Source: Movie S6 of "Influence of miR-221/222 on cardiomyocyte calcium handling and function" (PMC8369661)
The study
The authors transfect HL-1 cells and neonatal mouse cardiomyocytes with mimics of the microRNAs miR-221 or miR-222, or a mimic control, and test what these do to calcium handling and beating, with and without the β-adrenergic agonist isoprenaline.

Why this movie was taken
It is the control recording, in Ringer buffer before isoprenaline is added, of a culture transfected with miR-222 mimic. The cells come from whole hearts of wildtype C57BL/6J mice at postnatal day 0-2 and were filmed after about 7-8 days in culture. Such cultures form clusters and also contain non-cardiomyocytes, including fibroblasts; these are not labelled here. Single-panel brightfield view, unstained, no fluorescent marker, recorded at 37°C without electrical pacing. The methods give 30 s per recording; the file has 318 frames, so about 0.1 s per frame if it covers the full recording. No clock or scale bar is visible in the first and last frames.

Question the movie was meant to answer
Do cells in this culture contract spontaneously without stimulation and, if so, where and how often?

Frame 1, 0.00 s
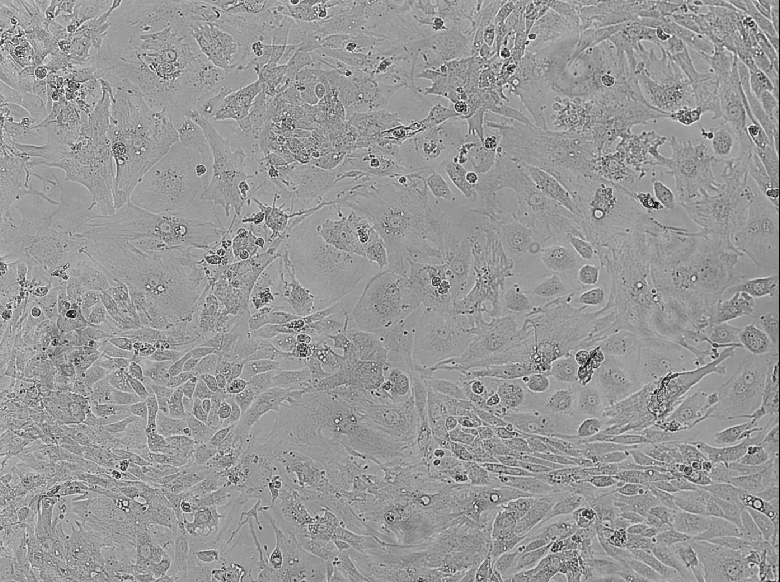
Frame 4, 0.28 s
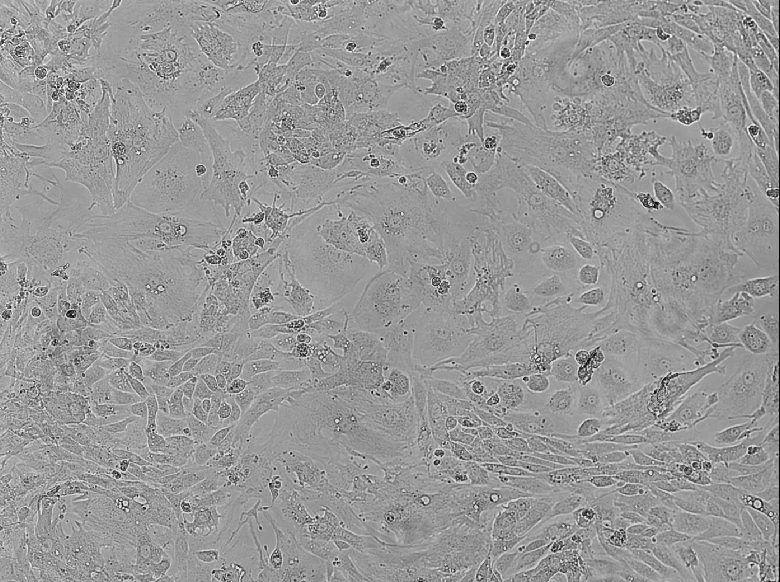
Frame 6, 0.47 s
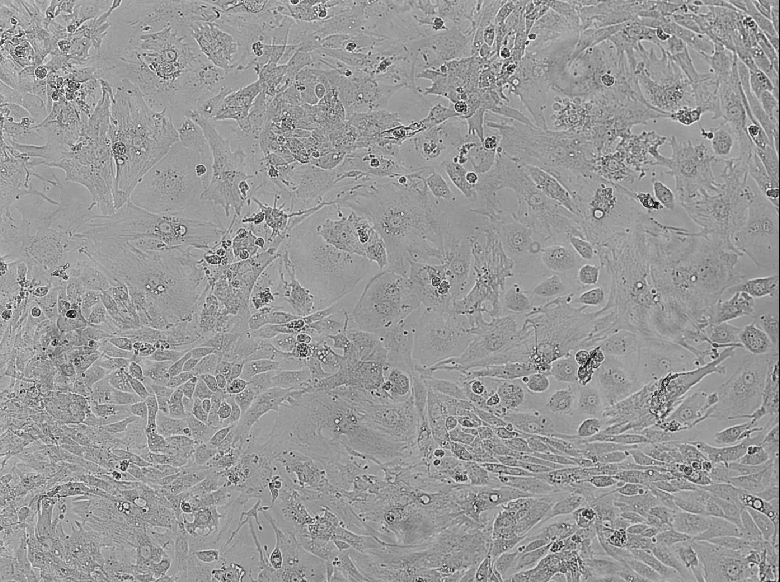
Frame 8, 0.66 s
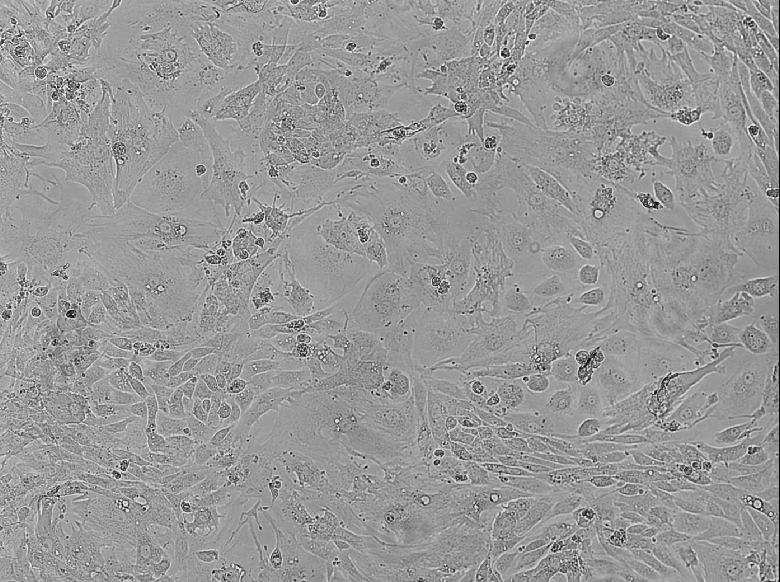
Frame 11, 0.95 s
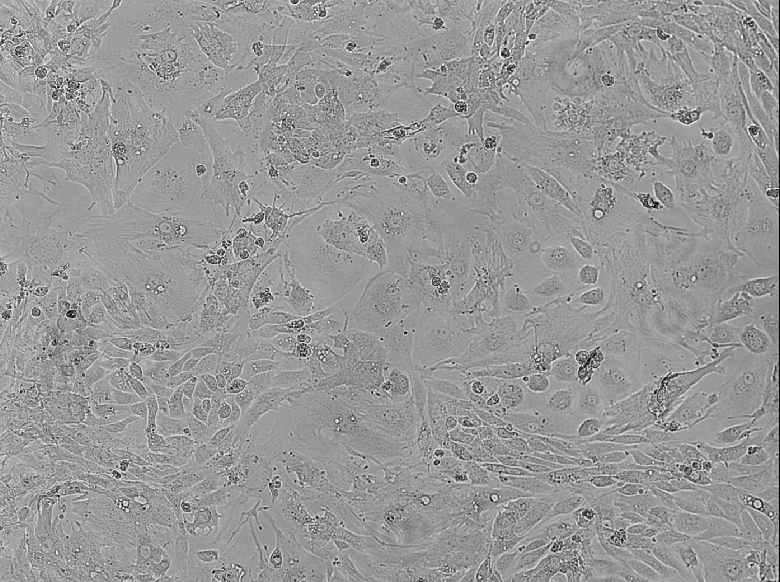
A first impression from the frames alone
A fast edge cluster drives a slower network, and its early beats fail to spread. By the frame-by-frame notes the cluster contracts 43 times and the network 29 times. The cluster usually leads by 0.1-0.2 s, and the unfollowed beats are mostly those about half a second after the previous one. In the last 4 s the cluster slows and every beat is followed. That rate dependence looks like exit block caused by refractoriness or source-sink mismatch, giving the network a slow, irregular rhythm from a faster source. Reduced L-type current under miR-222 could worsen such block, but that is a guess and one culture cannot show it. The movie shows motion only, so conduction block is inferred.

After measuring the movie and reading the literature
Fast heart-cell cluster drives neighbours, sometimes without success
In one dish of newborn mouse heart cells, a fast-beating cluster leads all 29 beats of the surrounding network, but 14 of its 43 beats are not followed, mostly those arriving when the network has only just contracted.

What cannot be tested comes first: the movies show motion, so excitation, and hence conduction block, is inferred. One dish carries the result.

The first reader's counts are exact. A crowded cluster at the upper-left edge contracts 43 times and the network across the field 29 times, almost in unison. All 29 network beats follow a cluster beat, 26 of them by 0.09-0.19 s, and the network falls silent when the cluster pauses. Shifting one rhythm against the other never reproduces this, here or in the same dish under isoprenaline (29, 40). The cluster, or something just outside the field, leads.

Why are 14 of 43 beats unfollowed? Short cluster intervals matter, but 13 of 25 beats at 0.4-0.6 s still pass (16). The network's own rest separates them better: 0 of 7 pass within 0.33 s of a network beat, 24 of 25 after 0.5 s. At matched cluster interval, 11 of 12 pass after longer rest and 2 of 13 after shorter (40). That fits recovery-limited exit block, though a 2:1 alternation would look the same. The matched test is null in both isoprenaline movies (18/21 vs 16/22; 21/21 vs 19/21), where failures are few (40), and delay does not lengthen progressively in any movie (16, 28).

In 5 of 11 plain failures a patch 500 um away twitches weakly; in 6 it does not (17). Some beats may therefore die beyond the cluster's border, or the network may be excited and barely shorten.

After unusually slow transmissions the cluster often beats again at once: 7 of 9 such events in three movies (40), with the bottom-left patch ahead of the cluster in the clearest ones (23, 33). This suggests an echo. But only 7 of 15 short cluster intervals follow a slow transmission, order is unclear in one event and another may start at bottom-right. I rate the echo at under even odds.

Following rises from 29/43 to 45/56 to 53/59 under isoprenaline (16, 28); cause and time are not separated. The mimic-control baseline beats 49 times nearly everywhere but is a denser sheet, and its isoprenaline movie also has incomplete beats (27, 33), so nothing here implicates miR-222. Refractoriness and source-sink mismatch cannot be told apart.

The paper plots only the cluster's trace (Fig. 5A, ROI 1) and per-dish means; Fig. 5, S4-S9 and the supplement text do not describe a leading cluster or failures (2, 5, 20, 41-45). Engineered pacemaker spheroids already show partial capture improved by beta-agonist (37). This is a well-measured new case of known physiology, with one practical point for this dish: counts by region mix pacemaker rate and transmission.

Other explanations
(1) Network excited on every beat but shortening invisibly (mechanical restitution or alternans): about 20%. For: graded weak bottom-left movements at 5 of 11 failures (17); early beats contract less (established knowledge). Against: other regions read near zero at failures (17), and transmitted early beats are near full size (23). Only voltage or calcium imaging can exclude it.
(2) Two independent pacemakers: under 3%; shift tests in three movies (29, 40). Some single cells (250,100; 215,45; 450,70) do beat on their own (4).
(3) Hidden common source outside the field: about 20%, compatible with block; the cluster touches the edge, so 'source' may mean first visible site.
(4) Tugging or drift: under 3% for the whole pattern. Small movements at (100,140) during failures may be tugging; those 500 um away are unlikely to be.
(5) Short cluster intervals are intrinsic double beats or a separate focus, not echoes: about 55%; 8 of 15 short intervals have no long delay before them (40).
(6) Concealed conduction explains the one late failure (beat 21): weak. Of the 5 cluster beats after a weak bottom-left movement, only this one failed (16, 17).

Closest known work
PMC6864514 (opened in passages), nearest: TBX18 pacemaker spheroids beside neonatal rat ventricular monolayers; only some beats pass from source to sink and beta-adrenergic stimulation raises pace-and-drive. Same: cluster drives sheet, incomplete capture, more capture with beta-agonist. Different: engineered source, calcium mapping. Left as new: the beat-by-beat dependence on network rest in an unengineered, unpaced culture, and the possible echoes; neither was found in the passages read.
PMC9541716 (opened in passages, 34, 39): activity in murine ventricular cultures starts at the culture's edge and its site switches; no such block in the passages read.
PMC8369661 (source, opened): rates only.
PMC7058603 (abstract only, 36): miR-221/222 reduce L-type current. PMC4452796 (abstract only, 38): reentry and activity stability in rat monolayers.
Exit block, concealed conduction and reflection are textbook (established knowledge).

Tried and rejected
Loose lag window mislabelled the three post-delay beats as followed; replaced by one-to-one assignment (16). Wenckebach: not significant in three movies (16, 28). First motion map contaminated by relaxation of the previous beat (8); replaced by frame-to-frame energy (17). One tile script gave no output (22), rerun (27). 'No network beat without a cluster beat' has little power in ISO because the 0.5 s window nearly spans the interval; replaced by shift tests (40). My earlier claim that short cluster intervals occur only after long delays was wrong: 7 of 15 do (40). Weak bottom-left movement at failures in ISO is also inconsistent: at least 0.25 in 5 of the 9 ISO 1 failures that are not post-delay beats (40).

